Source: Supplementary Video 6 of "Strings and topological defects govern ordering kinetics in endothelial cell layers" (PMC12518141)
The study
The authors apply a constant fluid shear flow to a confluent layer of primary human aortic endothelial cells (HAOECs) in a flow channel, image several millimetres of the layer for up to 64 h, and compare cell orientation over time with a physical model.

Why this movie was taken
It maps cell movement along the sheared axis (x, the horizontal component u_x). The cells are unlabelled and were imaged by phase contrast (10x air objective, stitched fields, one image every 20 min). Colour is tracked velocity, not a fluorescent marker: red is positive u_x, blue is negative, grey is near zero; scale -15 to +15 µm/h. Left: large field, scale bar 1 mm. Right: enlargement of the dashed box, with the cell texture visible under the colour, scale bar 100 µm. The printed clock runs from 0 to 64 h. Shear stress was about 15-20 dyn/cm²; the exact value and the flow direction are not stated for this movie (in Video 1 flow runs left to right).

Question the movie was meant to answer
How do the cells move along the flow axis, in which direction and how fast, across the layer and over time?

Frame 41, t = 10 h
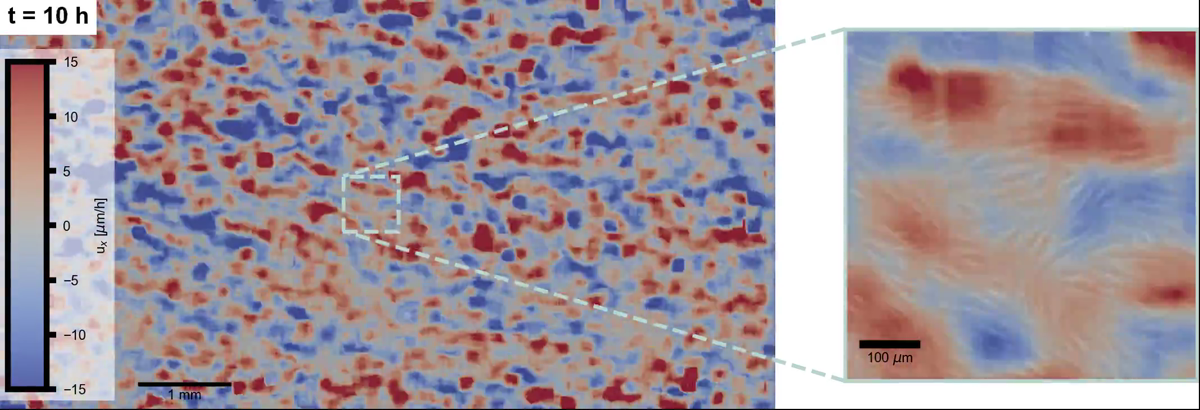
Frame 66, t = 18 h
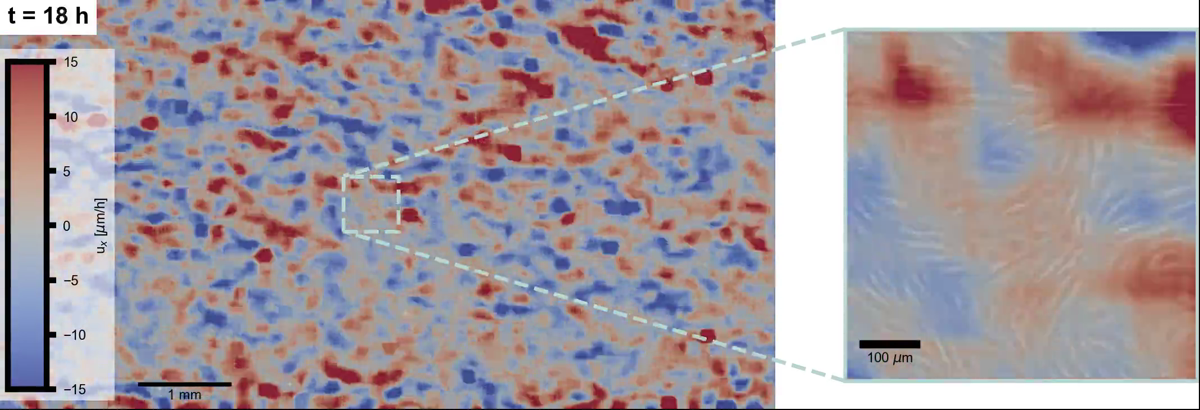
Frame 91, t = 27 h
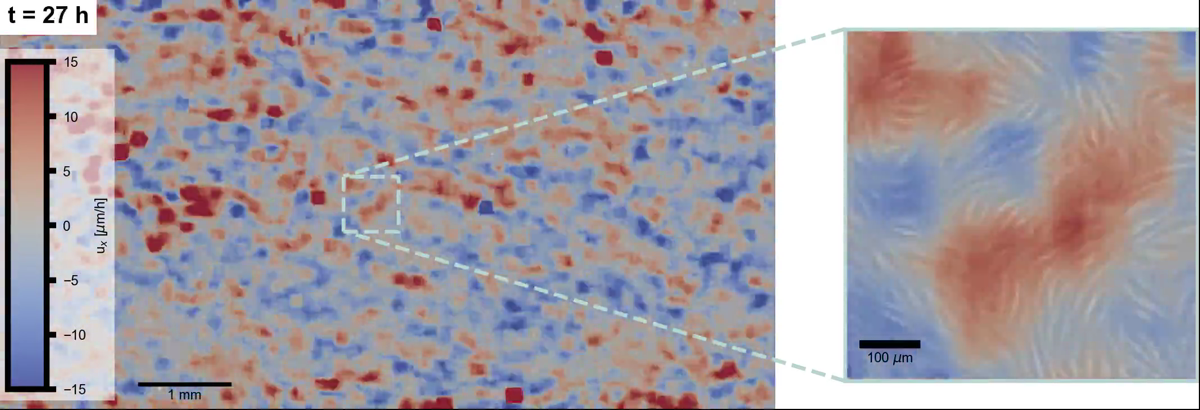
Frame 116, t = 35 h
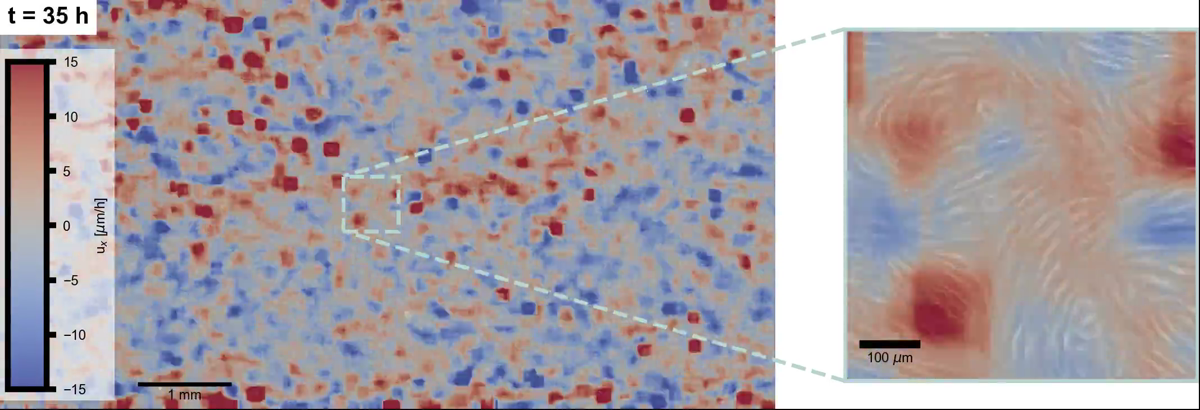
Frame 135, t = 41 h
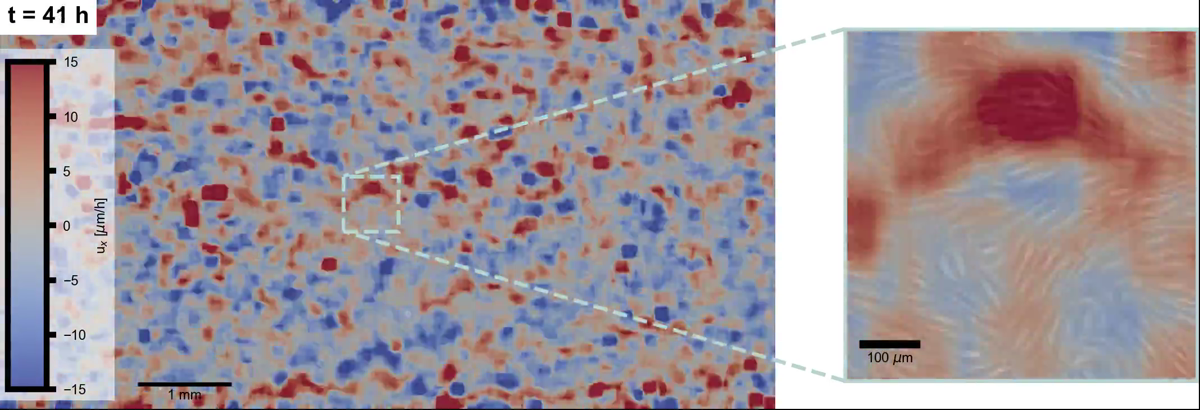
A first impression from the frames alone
Fan-like cell texture sits under a persistent lagging patch, beside an oblique leading lane: possible nematic defect flow. Seen: between about 22 and 29 h a lagging patch near the top of the enlargement stays above or within cells that fan out in different directions. A leading lane runs obliquely below, partly along the local texture, at about 10 µm/h from the mean. The fan is still recognisable at 31 h, when the lag has faded. Established: active nematic layers can generate stereotyped flows around orientation defects. Inference: once shear guidance lapses, defect-driven stresses may set local motion. Only u_x is shown, so the flow pattern and the defect charge are not established.

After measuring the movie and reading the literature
Cell lanes beside a misfit in cell alignment
The fan in the vessel-lining cells does mark a paired fault in their alignment and a lane of faster cells runs past it, but the motion at the fault reversed several times while the fault stayed put, so the fault does not appear to set the local flow.

First, what is missing: the decisive test, both velocity components around defects over the whole layer and in independent experiments, could not be run. Movie 6 gives one component of one experiment; late hours hold too few defects.

Aortic endothelial cells under steady shear first align, then partly lose alignment, then realign. The first reader saw, in the middle phase, a fan of cells under a slow patch and a faster oblique lane, and suggested that an orientation defect was driving the motion.

The fan is a real defect site. Movies 2 and 6 show the same region pixel for pixel. In 10 of 10 hours from 22 to 31 h a +1/2 and a -1/2 defect face each other there, 120-200 um apart. The slow patch is real but shorter than stated: -3 to -10 um/h at 20-25 h, near zero at 26-29 h, positive from 30 h. The lane averages +2 to +5 um/h at 24-31 h and moves along the cells. About 17% and 13.5% of same-size sites are as extreme.

The proposed cause does not hold here. The +1/2 defect keeps its heading, yet velocity at its core is negative in 5 hours and positive in 5. My own tracking in the enlargement, with both components, finds no mean flow along the heading (-0.27 um/h, sd 5.1, 27 defect-hours). Cells at defects are slower than at random sites.

One measurement speaks for defect flow. Over the whole layer at 22-36 h, horizontal velocity at +1/2 defects is biased toward the tail: 342 of 548 defect-hours, 15 of 15 hours, slope -0.87 um/h, p=0.020, and p<0.001 once each site's time mean is removed. But it falls to p=0.093 after removing variation above about 1 mm, is broad and strongest over 100 um ahead of the core, is also present at 8-21 h, and has the sign opposite to the extensile model. Domain walls show the extensile sign (r=0.12-0.27), partly as standing structure.

My reading: common velocity fluctuations beside a bound pair, with a lane following a tilted domain. The paper already links strings and splay to displacement along and against flow. Antiparallel endothelial streams, including under shear, are published, and tailward flow at +1/2 defects is known in myoblasts. What remains is a weak tailward bias in one layer, at odds with the paper's extensile motion without flow: a lead, not a result.

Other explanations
1. Defect flow sets the patch and lane (about 12%). For: across the field at 22-36 h the slope of u_x on head_x is -0.87 um/h (717 validated defect-hours, p=0.020, shifted-site null), -1.02 with p<0.001 after removing each site's time mean; negative in 15 of 15 hours, though hours are correlated; 342 of 548 defect-hours tailward, 313 after removing the mean velocity at defects. It weakens at 12-h time shifts. Against: opposite sign to the extensile model; p=0.093 after 1-mm high-pass; map broad, strongest 107-160 um ahead of the core; also negative at 8-21 h (12 of 14 hours, p=0.049), so not special to the disordered phase; no consistent flow at this site. Around -1/2 defects at 22-36 h there is no clear pattern (+0.19 and +0.27 um/h, null sd 0.18-0.20, n=746); at 8-21 h outward flow on radial arms is +0.69 (null sd 0.19, 25 shifts), which I cannot explain.
2. Velocity-tracking artefact (about 13%). For: square saturated blocks, poor frame-level agreement. Against: time-averaged r=0.74, persistence.
3. Drift or repeated frames (under 3%): none repeated.
4. Division or extrusion near the fan (about 2%): rounded dark cells in Movie 1, untested.

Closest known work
PMC12518141 (source, opened): same region, pairs and orientation-velocity coupling. Left over: defect-averaged measured flow.
PMC9120158 (opened, selected passages): HUVEC on grooves form antiparallel streams 100-150 um wide; a section is headed 'External shear flow also induces antiparallel cell streams' (heading and opening lines read). Same: with/against streams in endothelium. Differs: defects said to be essentially absent on grooves.
PMC10019763 (opened, selected passages): C2C12 myoblasts, velocity averaged around 350 +1/2 defects (5,398 observations), flow at the core toward the tail, contractile. Same test and same sign as my weak bias. Differs: cell type, no shear. Neural progenitors described there as extensile.
PMC8791053 (abstract in search only): theory of flow around defects with friction.

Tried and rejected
Random-heading maps; heading permutation, too lenient because defects persist; tile bootstrap; shifted-site null; 1-mm and 0.5-mm high-pass (0.5-mm slope -0.40, CI -0.84 to -0.02) and removal of site time mean; both components by PIV in the inset and -1/2 averages. Synthetic +1/2 confirmed heading sign. Charge control: red dots wind +1/2 in about half and almost never -1/2, random sites wind 0 in 96-98%; so about half of marks failed validation at my resolution. Defect drift uses rough nearest-neighbour matching. u_x at defects averages about +1 um/h above the field, unexplained. The 55-64 h comparison could not be made: too few defects (23 validated in 46-64 h). Not possible here: both components over the whole field, traction, independent experiments. Velocities rest on decoding a blended colour map clipped at 15 um/h.

